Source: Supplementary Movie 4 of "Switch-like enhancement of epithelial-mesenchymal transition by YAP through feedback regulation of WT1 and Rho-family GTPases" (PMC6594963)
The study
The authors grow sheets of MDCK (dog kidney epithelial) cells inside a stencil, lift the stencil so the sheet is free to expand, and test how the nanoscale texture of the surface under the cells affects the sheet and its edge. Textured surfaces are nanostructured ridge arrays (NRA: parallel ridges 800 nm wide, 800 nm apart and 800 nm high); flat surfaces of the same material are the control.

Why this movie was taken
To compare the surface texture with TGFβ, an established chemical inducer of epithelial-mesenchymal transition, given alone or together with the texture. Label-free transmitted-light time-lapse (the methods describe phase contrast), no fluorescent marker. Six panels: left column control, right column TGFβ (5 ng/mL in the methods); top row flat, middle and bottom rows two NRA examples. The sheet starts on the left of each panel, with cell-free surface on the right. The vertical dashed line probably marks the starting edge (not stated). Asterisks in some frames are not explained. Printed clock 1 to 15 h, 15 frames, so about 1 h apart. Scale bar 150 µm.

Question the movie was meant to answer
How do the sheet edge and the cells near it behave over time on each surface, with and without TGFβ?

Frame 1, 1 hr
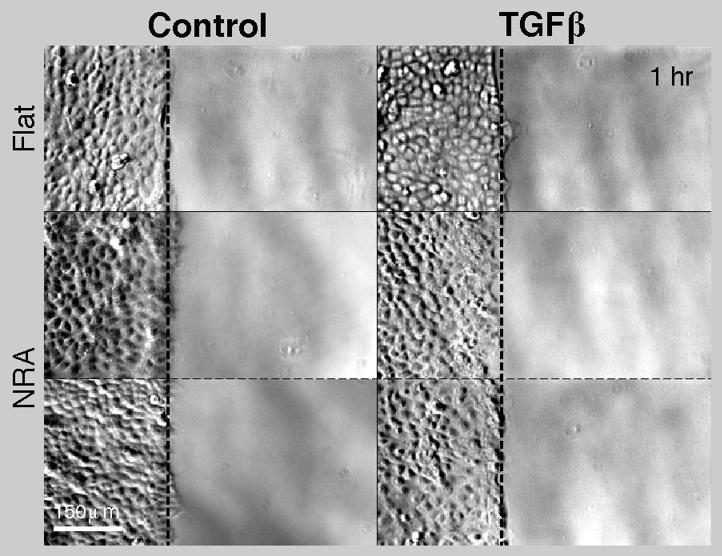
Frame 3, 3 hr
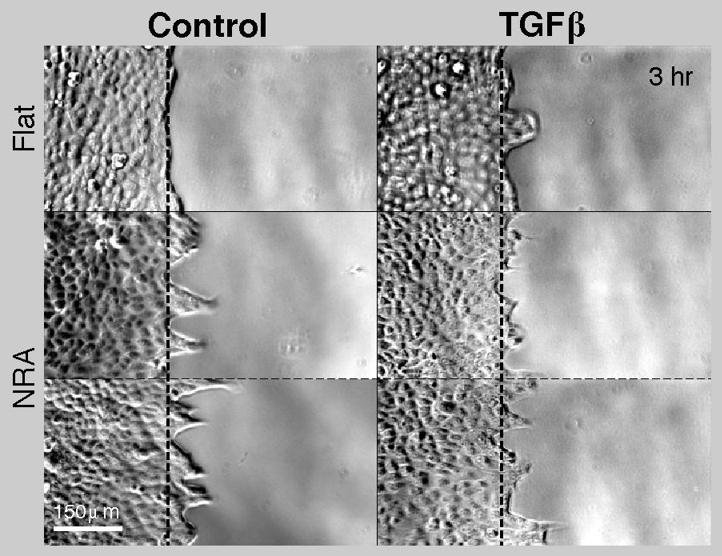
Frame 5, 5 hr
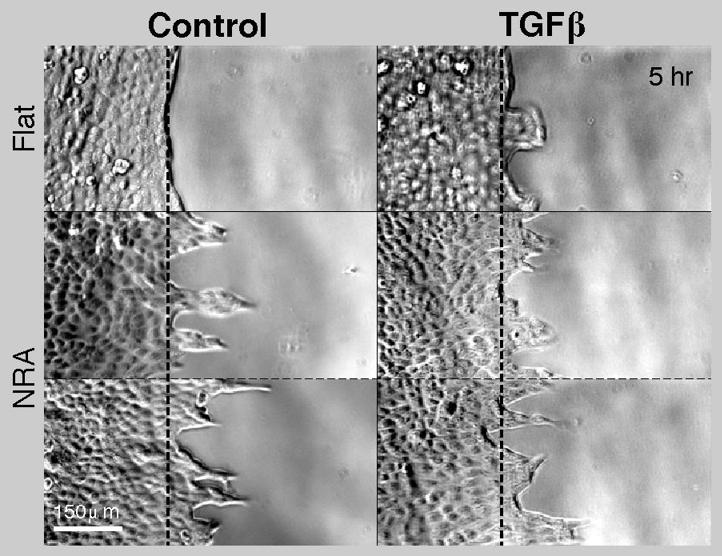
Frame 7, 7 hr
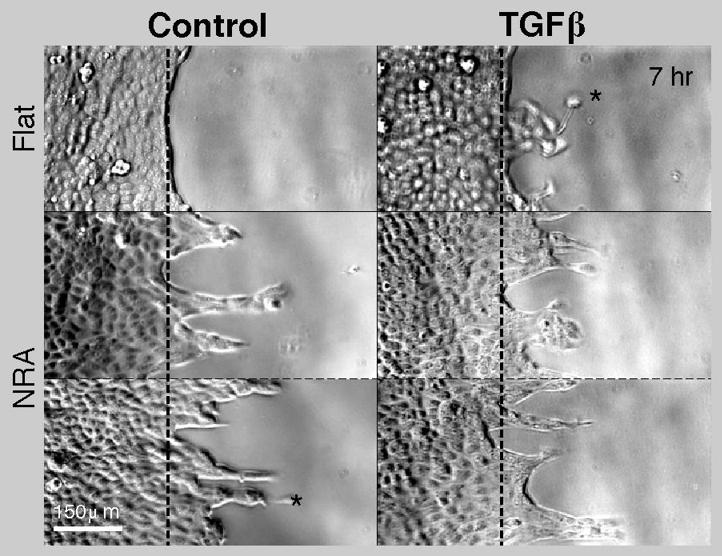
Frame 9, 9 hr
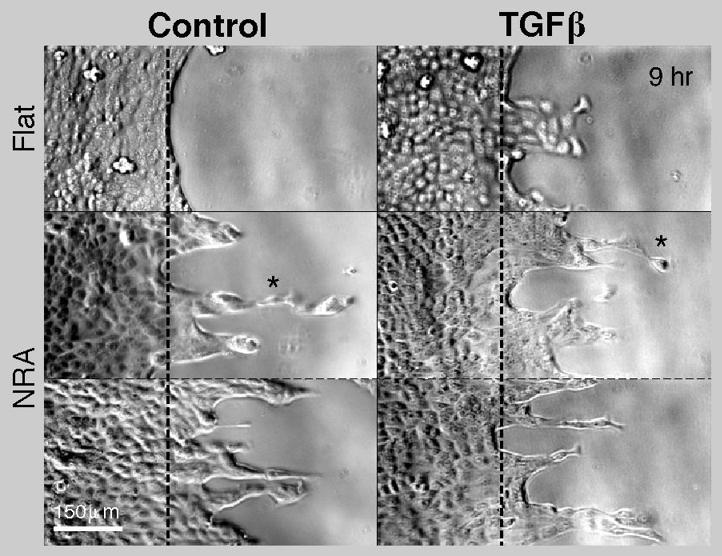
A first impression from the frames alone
The interior seems to creep forward although the front does not move. Seen: two bright bodies on the sheet stay recognisable throughout. By rough reading, one shifts toward the front by about 60-80 µm and the other by about 30 µm, while the middle of the front stays at the starting line. The cell texture also looks finer later, which may be focus. Inferred: cells are crowding behind a held margin or flowing sideways to feed the advancing flank lobe, so the stationary edge is a restraint on a moving sheet, not a sign of quiescent tissue.

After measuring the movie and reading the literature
Cell sheet keeps flowing behind its stalled edge
In one kidney cell sheet on a flat surface, cells behind a stretch of edge that barely moved for 14 hours kept creeping toward it at about 3-5 micrometres an hour; whether they pile up or slip sideways is not settled.

What could not be tested comes first: there are no force, actin or nuclear-density data for this field, so what holds the edge, what drives the flow and whether cells crowd remain open.

A sheet edge that does not move is easily read as a sheet that does not move. In this flat control that reading is wrong, although the evidence first offered was not the right evidence. The two bright bodies do travel, about 95-103 µm and 29 µm, over a free surface fixed to within a pixel. But the edge advances at both bodies' rows.

The truly held stretch, rows y 95-143, moves only 2-4 px in 14 h. Behind it the cell texture, tracked without the bodies, moves toward the edge in 11-14 of 14 intervals at every distance tested: about 5 µm/h inside and 3 µm/h at 20-25 px from the edge. The method recovers an injected shift and fails on mismatched tissue; kymographs show the same streaks. So tissue behind this edge is not quiescent.

Where the cells go is less certain. Forward convergence of about 2% per hour is matched by sideways extension, with net area change zero within 3% per hour, but both have the expected sign in only 9 of 14 intervals. Flow turns toward the upper lobe in the upper third (10 of 14) and is not different from zero in the lower third. An early budget suggested accumulation and was not reproduced. Finer texture occurs at the advancing margin too. Crowding of up to about 30%, or in the unmeasured last 40 µm, is not excluded.

In the flat panel of Supplementary Movie 1, while part of the edge stays at the line, cells behind it move toward the lobe at about 12 µm/h and forward at 5 µm/h, each in 11 of 12 intervals. This repeats the motion but not the strain: tissue there spreads (+0.14/h), which counts against crowding and also against diversion at constant area. One ridge panel has a short held valley with forward flow in 14 of 14 intervals, confounded by nearby fingers.

The paper plots flat interior cells moving 12-15 µm/h and a correlation length, without separating held from advancing edge in anything I read or viewed. Active followers behind unprotruded MDCK margins are known (PMC6110746). What is left is a measured instance of flow behind a held edge, in two flat fields.

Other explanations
1) Crowding behind a held margin: for - forward convergence about 2%/h (10 of 14 pairs), finer texture, first median budget +2.4%/h. Against - net divergence is zero within ±0.03/h, negative in only 6 of 14 pairs; texture also becomes finer at the advancing margin; Movie 1 shows spreading. Up to about 30% over 14 h, or in the last 40 µm, is not excluded. About 35%, alone or with diversion.
2) Stage drift: excluded in Movie 4, under 2%; weakly controlled in Movie 1.
3) Loose debris sliding on a still sheet: cell texture moves independently of the bodies. Under 5%.
4) Velocimetry artefact: injected shift recovered, mismatch control fails as it should. About 5% inside, about 20% within 25 px of the edge, where ncc is about 0.6.
5) Quiescent tissue behind the still edge: excluded for this field.

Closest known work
Nearest opened: PMC6110746 (passages): followers behind MDCK margins show higher traction and stress and local unjamming before leaders appear; leader spacing about 162 µm matches force correlation length; follower pull precedes actin cable breakage. Same: active tissue behind a not yet protruding margin. Left as new: measured net flow and strain behind a stretch held for 14 h beside a growing lobe, in one field.
PMC5990758 (passages): advancing cells pull followers; interior velocity depends on density. Same: interior flow toward free space; different: averaged along advancing fronts.
PMC4109844 (passages): coordinated clusters form away from the edge and disintegrate near the front. Different: advancing fronts.
PMC7757824 (abstract only): fingers and swirls in simulated spreading.
Petitjean 2010 on velocity fields is a lead only (cited in PMC6110746; not found).

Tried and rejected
Against my reading: Movie 1 divergence +0.14/h contradicts area-conserving diversion; lower-third sideways flow not different from zero; eyy falls from 0.026 to 0.012/h in the second half; eyy and exx intervals touch zero with the largest window; first budget suggested accumulation and was not reproduced. Texture as a density proxy rejected. Blob centroids failed early and were replaced by template tracking; upper body's start uncertain by about 4 px. Cell counting not attempted (cells about 7 px). Checks ended in code errors.

